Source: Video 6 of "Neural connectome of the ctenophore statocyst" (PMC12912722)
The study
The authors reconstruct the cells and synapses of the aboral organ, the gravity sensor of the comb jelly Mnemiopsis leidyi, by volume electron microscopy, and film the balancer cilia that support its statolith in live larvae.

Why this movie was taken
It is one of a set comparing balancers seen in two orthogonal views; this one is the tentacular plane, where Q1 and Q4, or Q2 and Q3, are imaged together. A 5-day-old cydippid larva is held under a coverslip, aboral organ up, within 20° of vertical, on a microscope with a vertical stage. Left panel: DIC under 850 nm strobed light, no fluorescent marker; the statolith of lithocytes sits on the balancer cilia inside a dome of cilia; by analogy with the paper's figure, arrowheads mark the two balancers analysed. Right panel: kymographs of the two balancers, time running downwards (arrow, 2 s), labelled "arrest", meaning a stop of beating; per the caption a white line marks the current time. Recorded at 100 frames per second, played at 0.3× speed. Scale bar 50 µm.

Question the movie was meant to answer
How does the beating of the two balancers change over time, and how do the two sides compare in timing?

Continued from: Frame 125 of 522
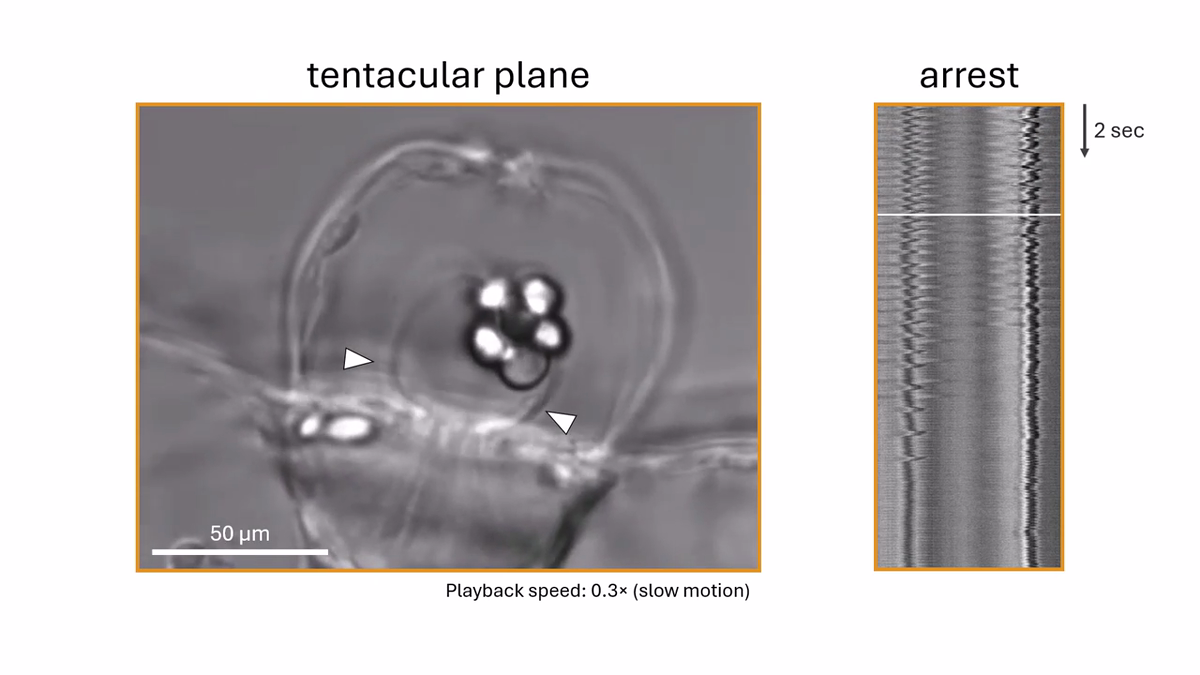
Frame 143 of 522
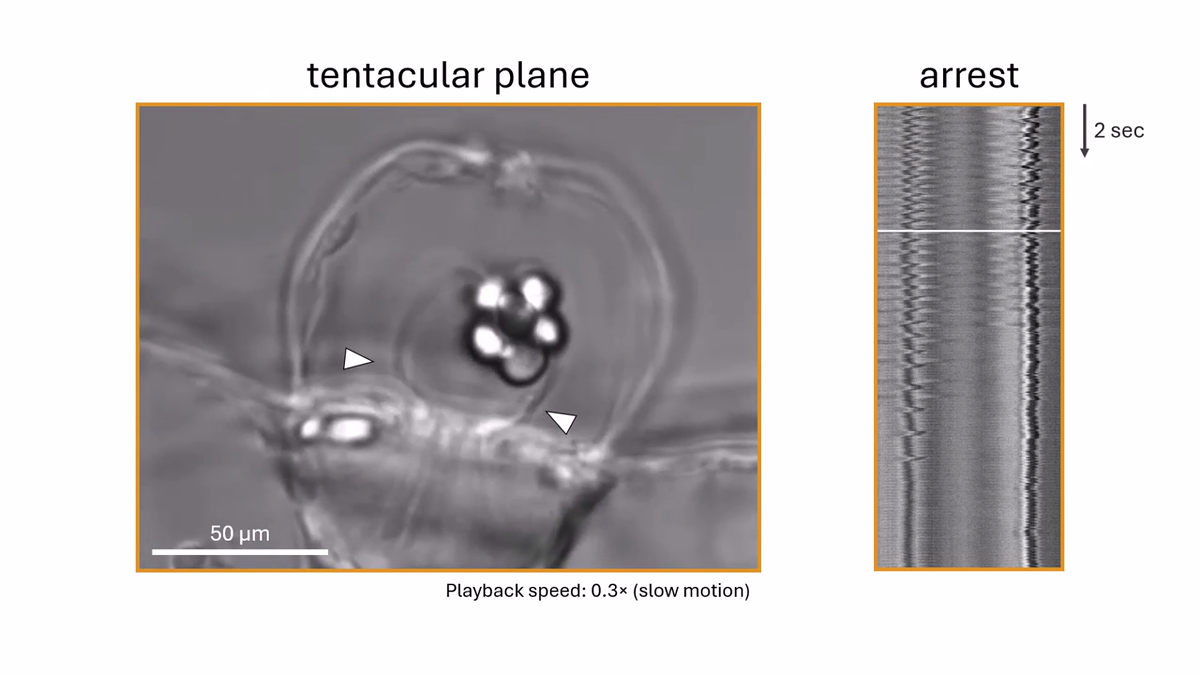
The loaded balancer strokes first and its partner follows, as their timing continues to slide. The loaded shaft is sharply bent along the floor about 0.1 s before the freer balancer's inward pose, and is already steep again as that pose is reached. The freer balancer recovers to a smooth outer arc, holds there, then bends inward again nearly 0.4 s after its first stroke. In that second stroke the loaded shaft only flexes slightly.

The loaded side thus makes one large stroke for two of its partner's, and its lead has grown from nothing to about 0.1 s over several strokes. A steadily changing lead is what two rhythms with nearly, but not exactly, a two-to-one ratio would give. The balancers probably have separate pacemakers with weak coupling, though nerve-net input could adjust each.

The lithocytes move about 1 µm toward the freer balancer, and the lowest turns grey again as the floor and dome change appearance. A small shift of the organ is probably involved.

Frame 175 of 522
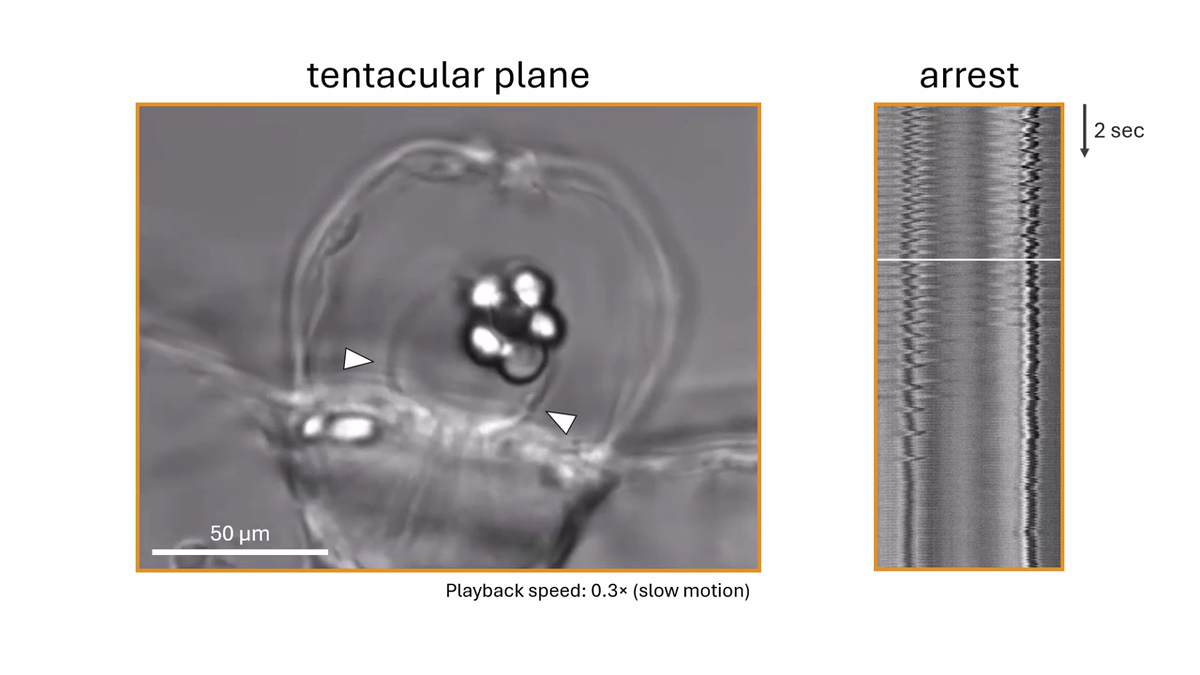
The loaded balancer makes its last large stroke early in this interval, then drops to small movements, so its side is the first to quiet. Its shaft flattens sharply along the floor while the freer balancer is in its outer arc, leading the partner's stroke by about 0.13 s. When its next large stroke is due, about 0.6 s later, the shaft bends inward much less, and by the end only undulations of about a micron remain.

The freer balancer keeps making full inward strokes, but its interval lengthens from about 0.33 to 0.5 s. Both pacemakers are therefore changing at once: one loses its large strokes, the other slows.

The upper lithocytes swing toward the loaded side with each freer stroke and back again, and they finish 2 µm or more toward the freer balancer. The rest of the organ drifts by about 1 µm the other way. The loaded shaft's remaining undulations follow this rocking and are probably largely passive. Altered loading, local neural inhibition or deformation of the organ could each have stopped the loaded side.

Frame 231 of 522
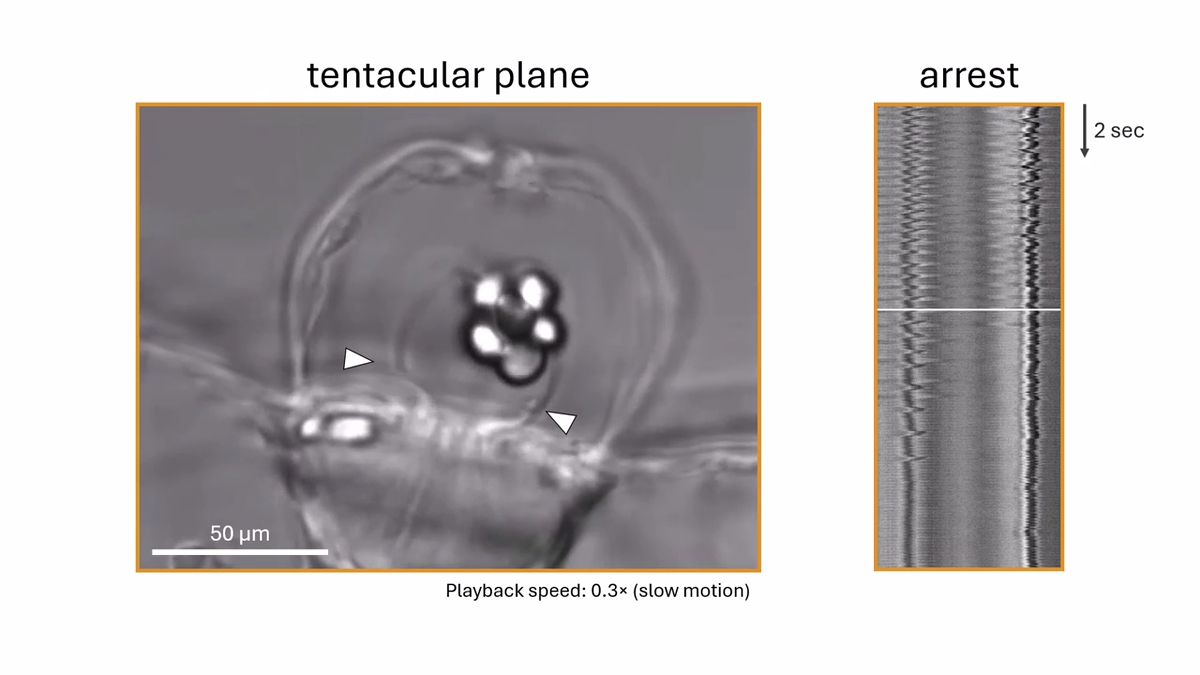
The loaded balancer stays almost still while the freer one keeps a slower rhythm. Over about 1.9 s the freer balancer makes five full inward strokes, each with its bulge over the floor, about 0.4–0.5 s apart, or just over 2 Hz by the kymograph's scale against more than 3 Hz before. The loaded shaft makes no large stroke; its trace carries only small undulations.

In the first half of the interval the upper lithocytes rock by 1–1.5 µm, toward the loaded balancer each time the freer one strokes, and the loaded shaft moves with them. That shaft is probably being pushed through the statolith rather than bending itself. Near the midpoint the cluster settles about 1 µm lower and toward the loaded side, the rocking fades, and the loaded trace narrows further, although the freer balancer still strokes fully.

The sides have thus quieted unequally and in different ways, one by losing stroke size and one by slowing. Local neural inhibition or a changed load could cause the first, and the settling of the statolith keeps the second possibility open.

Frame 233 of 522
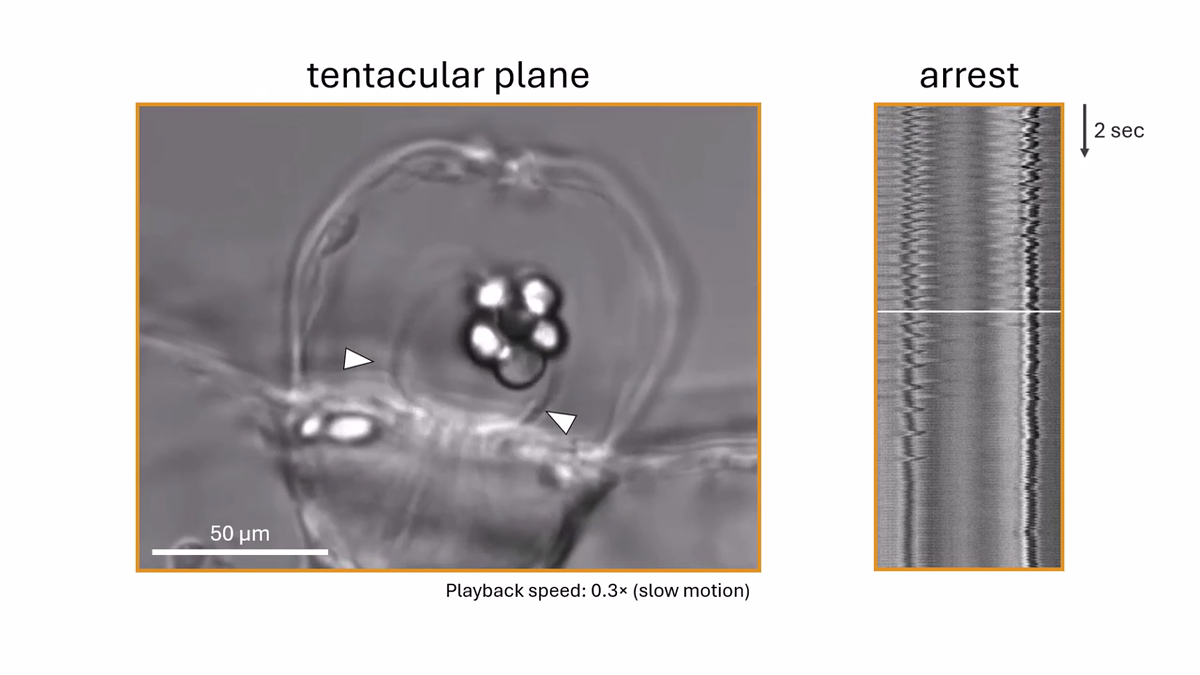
The freer balancer is recovering from an inward stroke while the loaded one hardly moves. Within about 0.07 s, the freer balancer's low bulge over the floor flattens and its shaft opens into a smooth outer arc, the base moving most. This quick return matches its earlier ones, so its bending cycle is intact even though its beats now come less often. The loaded balancer's shaft stays steep beneath the lithocytes and changes by well under a micron, within what a small movement of the organ could give.

The lithocytes shift by less than a micron toward the loaded side and slightly downward. The dome and floor bodies also change appearance, so a quick shift of the larva through focus, possibly a muscle twitch, may contribute. The loaded side was already quiet before this, so the movement cannot have caused its weakening.

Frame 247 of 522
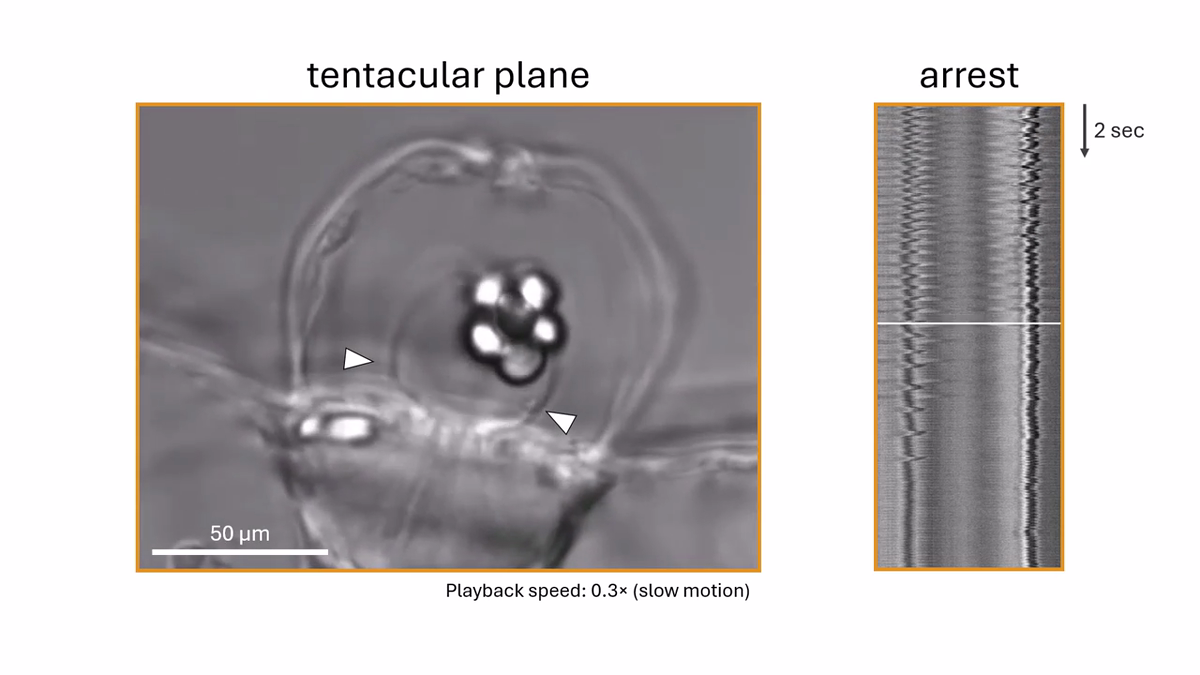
The freer balancer makes one more full stroke while the loaded one stays quiet. It holds near its outer arc for most of this 0.5 s, bends inward low over the floor near the end, then reopens within about 0.07 s. Its motor can therefore still drive a fast stroke. That bend comes nearly 0.5 s after the previous one, which is the slowed but fairly even rhythm of its last several beats. The loaded shaft changes only slightly in curvature and contrast, in keeping with its narrow kymograph trace. Unequal quieting suggests side-specific control or loading, but cannot yet distinguish them.

The upper lithocytes shift by up to about 1 µm while the lowest turns grey. Part of this is probably a slight movement of the organ through focus, so I would not read it as a change in load.

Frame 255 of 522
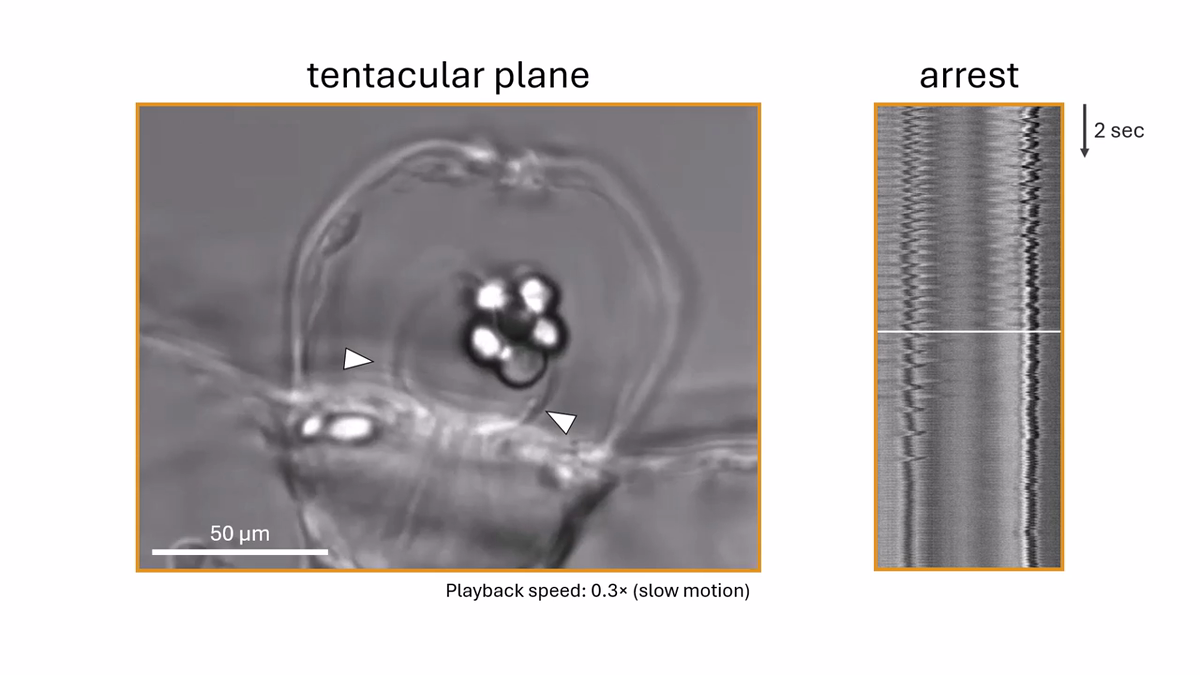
The freer balancer rests between strokes for this whole 0.27 s, without the low inward bulge. About one early beat passes with no stroke, but its intervals are now nearly 0.5 s, so this is the waiting part of a slowed cycle and not a skipped beat. During the wait its base creeps slowly inward along the floor by a few microns, as it does before each stroke. The snap may therefore follow when this slow bend reaches some threshold, a guess that would make the pacemaker a relaxation oscillator.

The loaded balancer's shaft looks more distinct but makes no sweep, matching its narrow trace. The lowest lithocyte turns clear again, so a small shift through focus probably explains much of that sharper look. The statolith stays supported while active bending is weak, so the bundles' elasticity probably carries much of its weight. Neural inhibition and altered load both remain possible causes of the quieting.

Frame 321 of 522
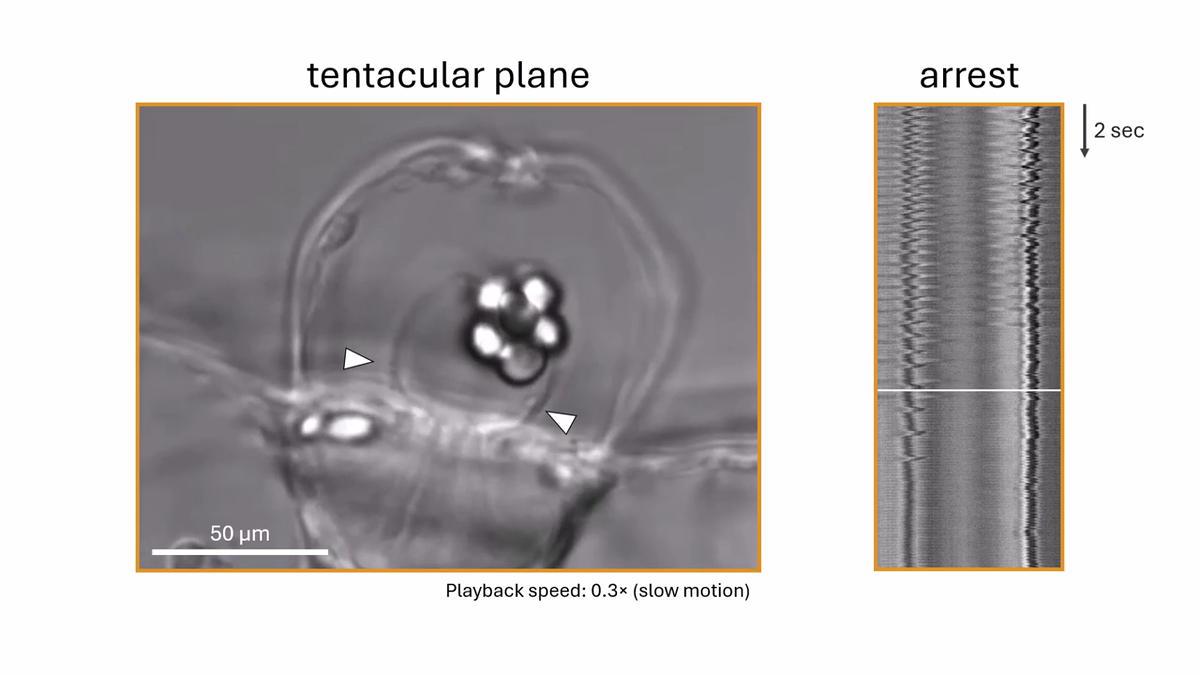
The freer balancer slows further, stroke by stroke, while the loaded one stays quiet. In 2.2 s it makes four full inward strokes, with gaps that lengthen from about 0.5 to 0.6 and then 0.8 s. Each stroke still snaps inward low over the floor, and the inward pose is held slightly longer than in the early beats. The loaded shaft stays steep beneath the lithocytes with changes of about a micron or less.

The bending machinery is therefore intact and the wait before each stroke is what grows. Slower pacemaking in the balancer cells would do this, and inhibitory input could cause it, but no neural activity is recorded here.

Between these strokes a faint, out-of-focus brightening appears about three times just inside the freer balancer's base, when that balancer is in its outer arc. It is probably one of the two balancers outside this plane, still moving. In early beats it came just before each freer stroke; now the two have come apart.

The statolith stays supported and shifts by about a micron, with no clear change in load.

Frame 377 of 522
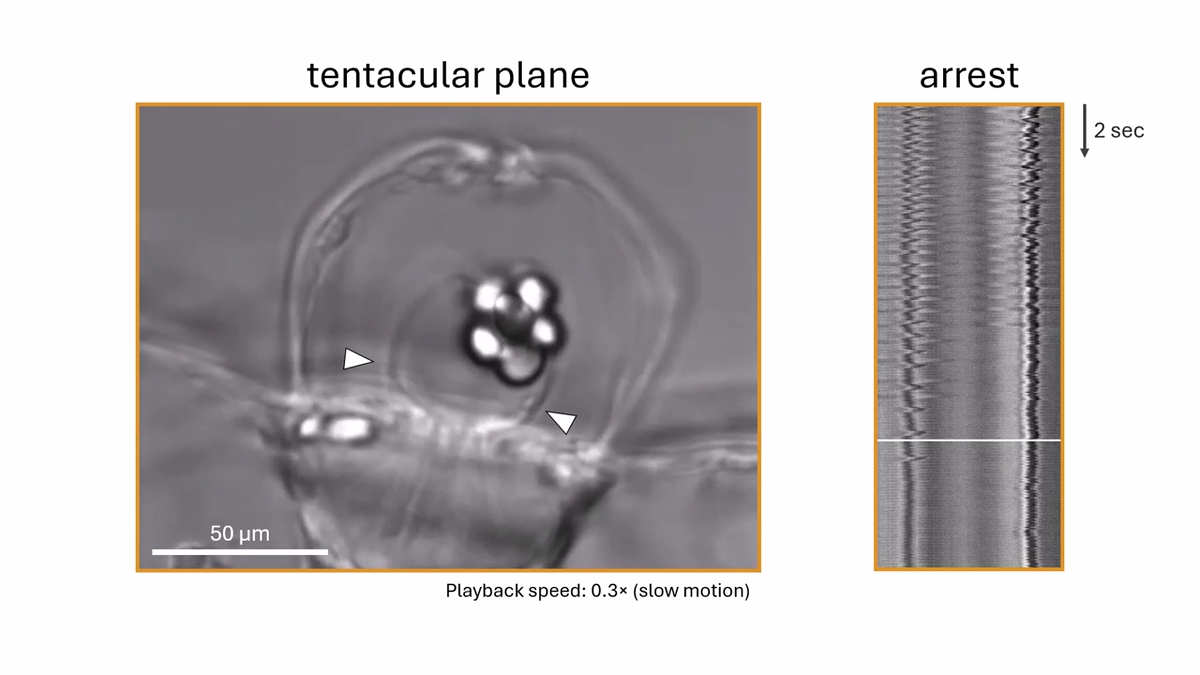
The freer balancer fires two separate, widely spaced strokes while the loaded one stays quiet, so the organ has not yet reached full arrest. Over about 1.9 s it rests in its outer arc, bends inward with the familiar low bulge about 0.7 s in, reopens, and bends again about 0.85 s later before returning to the outer pose. These are its only strokes here. The gaps are now nearly three times the early beat and fairly even, so the rhythm is slow rather than irregular.

Before each snap its base creeps inward over the floor, and the snap itself remains large. This fits a pacemaker that takes ever longer to reach the point of firing. The loaded shaft changes only slightly in curvature during its partner's strokes, so large bending on one side does not restart the other. Mechanical triggering through the statolith is therefore weak at best in this state, and side-specific neural inhibition remains plausible but unproven.

The upper lithocytes lean about 1 µm toward the loaded side with the second stroke and then settle back.

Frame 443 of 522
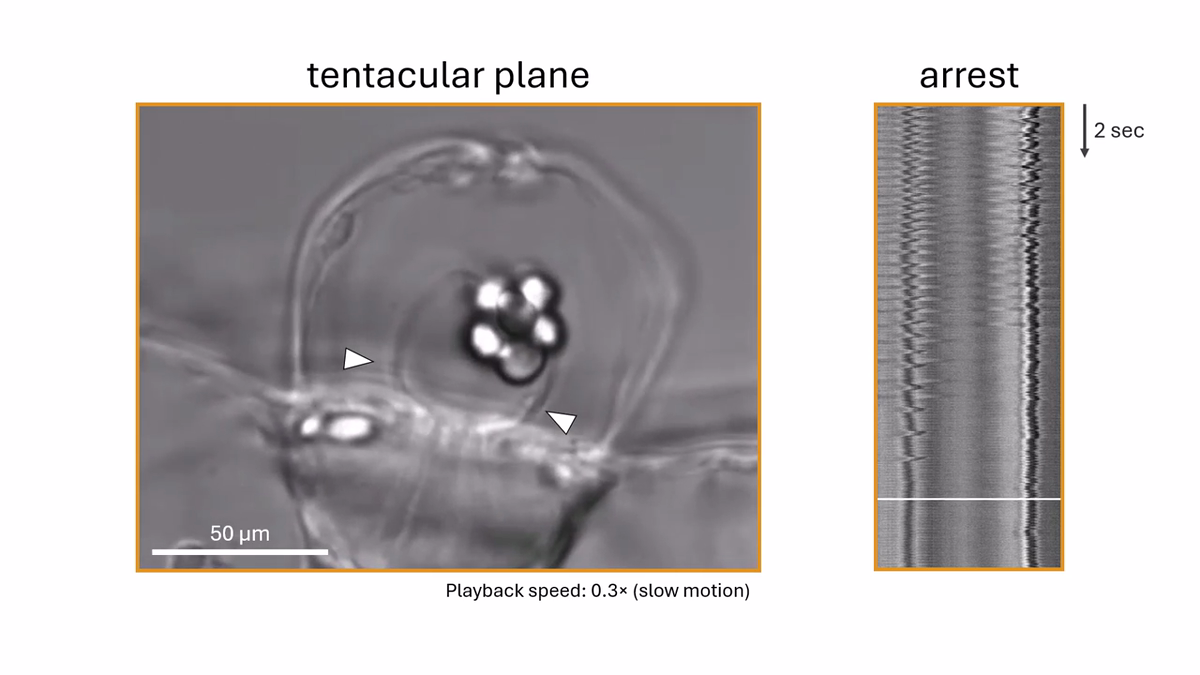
The freer balancer makes what looks like its last full stroke, and large-amplitude beating has now stopped on both sides. About 0.65 s into this 2.2 s interval, its shaft snaps inward low over the floor and reopens into the outer arc, a little under 1 s after its previous stroke. It then makes no stroke for about 1.5 s, longer than any earlier gap. Its base creeps inward by a micron or more, as it did before earlier strokes, but this time no snap follows. The last stroke is as large as the first, which supports failure to start a new stroke more than loss of bending power.

The loaded balancer stays steep with only slight changes. Its last large stroke came about 8 s before its partner's by the kymograph's scale, so the two sides were not stopped together. A common signal would have to meet very different sensitivity; neural inhibition of one side or altered load remains a hypothesis. The statolith stays supported, so the quiet bundles are probably stiff enough to hold it.

